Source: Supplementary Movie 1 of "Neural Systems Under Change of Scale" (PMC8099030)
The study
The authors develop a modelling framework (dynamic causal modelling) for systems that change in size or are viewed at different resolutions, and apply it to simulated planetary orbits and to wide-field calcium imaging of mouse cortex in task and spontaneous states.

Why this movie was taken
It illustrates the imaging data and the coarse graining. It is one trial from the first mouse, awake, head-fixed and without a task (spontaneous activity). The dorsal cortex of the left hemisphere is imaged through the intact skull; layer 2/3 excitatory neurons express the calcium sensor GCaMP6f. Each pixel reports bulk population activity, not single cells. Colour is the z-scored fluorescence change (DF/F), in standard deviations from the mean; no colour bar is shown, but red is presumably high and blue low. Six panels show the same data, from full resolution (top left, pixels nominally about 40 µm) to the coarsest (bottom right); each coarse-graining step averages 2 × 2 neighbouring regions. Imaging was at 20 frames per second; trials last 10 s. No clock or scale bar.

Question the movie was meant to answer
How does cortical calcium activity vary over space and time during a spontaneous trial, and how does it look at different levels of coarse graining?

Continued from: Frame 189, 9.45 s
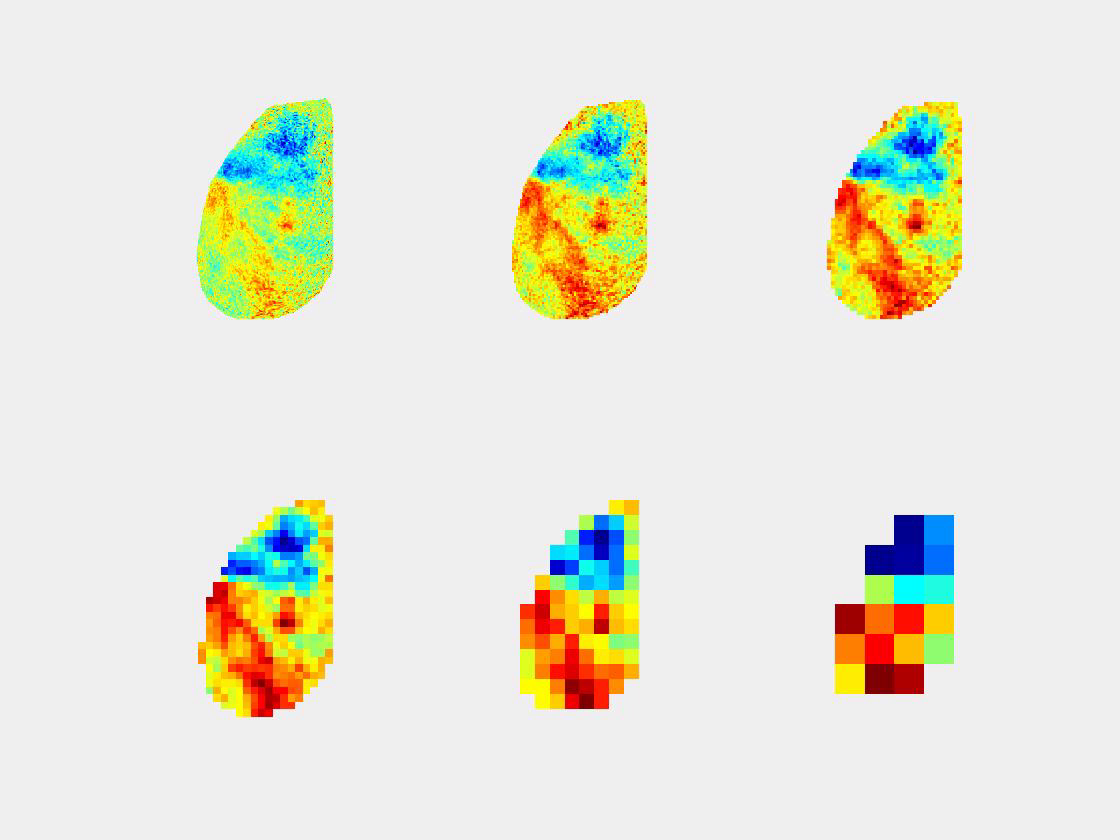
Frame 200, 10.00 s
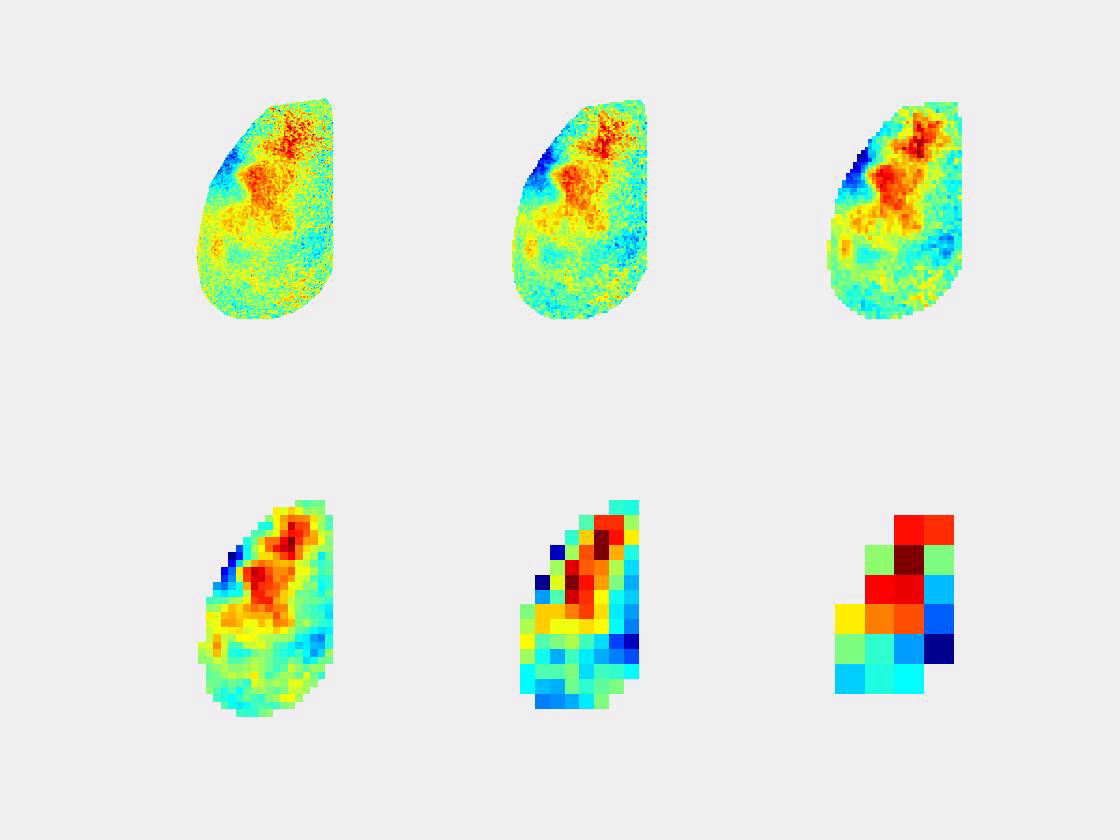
Frontal suppression gives way to activity in probable motor and adjoining somatosensory cortex, so the trial ends with frontal cortex leading but the anterolateral margin low. The oblique band and a lateral focus are still present at 9.50 s; at 9.55 s the map inverts, with a narrow anterolateral frontal rim high and central cortex low. So fast a reversal outpaces normal GCaMP6f decay and slow blood signals alike, so motion or signal processing probably contributes. The central low contracts centromedially by 9.65 s, and at 9.75 s regional contrast is only about three times the pixel noise.

By 9.80 s the centromedial area, perhaps limb somatosensory or parietal cortex, has turned high and broadens by 9.90 s; rebound or thalamic drive could explain this. The frontal low retreats to the margin and shifts backward along it, while medial frontal and frontal-central foci lead by 10.00 s. A broadly similar sequence occurred at 0.65-0.80 s and, less cleanly, around 2.56-2.71 s, suggesting a recurring circuit motif, though repeated movement could also produce it.

The coarsest panel keeps the frontal activity but leaves out most of the marginal low, which is still the minimum one step finer, so posteromedial cortex, perhaps retrosplenial, looks lowest.

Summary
Layer 2/3 excitatory neurons, coupled by corticocortical axons, thalamic loops and local inhibition, produced shifting regional patterns without a task; GCaMP6f reports their summed, slowed activity. Activity began in frontal, probably motor, cortex (0.00-0.10 s), moved weakly to probable somatosensory cortex (0.30 s) and returned frontally (0.80 s). The anterolateral, probably orofacial, site then turned from low to strongly high (0.90-1.41 s). Somatosensory activity (1.86-3.12 s) was interrupted by abrupt map reversals near 2.2, 2.7 and 3.2 s. An orofacial focus (3.42-3.67 s) gave way to a central-medial site (3.72-3.87 s), then posterior, probably visual, cortex dominated (about 4.0-4.8 s). A strong lateral face or whisker site (4.87-5.23 s) spread forward into the longest frontal event (5.4-6.9 s), which broke into several foci by 7.54 s. Activity ran backward along lateral cortex (7.64-7.84 s), frontal cortex stayed low (about 7.9-9.5 s) while orofacial foci appeared at 8.29-8.64 and 9.40 s, and the trial ended with frontal cortex active and its margin low (10.00 s). Self-generated movement and arousal may have driven this, but neither was shown.

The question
Partly answered. Spontaneous activity is structured: focal sites lasting a few tenths of a second coexist with gradients spanning millimetres, and frontal, sensory and posterior territories take turns dominating. Maps 50 ms apart correlate at about 0.8 on average, 0.2 s apart at 0.5 and 1 s apart near zero. Averaging removes pixel noise and preserves broad patterns, such as the frontal-high states at 0.00 and 10.00 s. Compact sites survive to 16 × 16 blocks, including the orofacial focus at 3.87 s and the marginal low at 10.00 s. Their absence from the coarsest panel is largely a loss of coverage: incomplete edge blocks are left out, so that panel shows only about 69% of the cortex. Averaging does merge neighbouring foci, as at 7.54 s. Colour is rescaled in every frame and panel, so only relative activity is shown. Measured against pixel noise, regional contrast is strongest at 1.1-1.4 s and 4.9-6.9 s, and weakest near 0.2, 3.2 and 9.75 s. One trial cannot show what is typical.

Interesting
1. The anterolateral to lateral, probably orofacial, territory turns low after its strongest events (high at 1.06-1.41 s, low by 2.31 s; high at 4.87-5.23 s, low from about 5.6 to 7.5 s). This could be inhibition, adaptation or blood absorption; in GFP-only mice blood changes alone can rival sensor signals [PMC12119086]. It is not a fixed after-effect, because over the whole trial the site shows almost no negative correlation with itself half a second to 2 s later. The two sequences are fairly certain, their cause is not. Haemodynamic correction, GFP-only mice and local electrophysiology would separate these.

2. Motor-sensory order is not fixed: lateral activity spreads into frontal cortex at 5.23-5.63 s, whereas frontal activity at 7.34-7.44 s precedes the orofacial focus at 7.59-7.64 s. This could reflect sensory-triggered responses versus movement commands. My confidence is moderate in the order, low in the cause. Face and limb video with event-aligned averaging, then silencing motor or sensory cortex, would test it.

3. A low shifting backward along the frontal margin, followed by frontal activation, occurs at 0.65-0.80 s and 9.85-10.00 s, and less cleanly at 2.56-2.71 s within one of the abrupt reversals. It may be a recurring circuit motif, a repeated movement or a motion artefact. My confidence is low, since the sequences match only moderately (mean spatial correlation about 0.45). Searching many trials for it, with motion regressed out and compared with time-shuffled data, would test it.

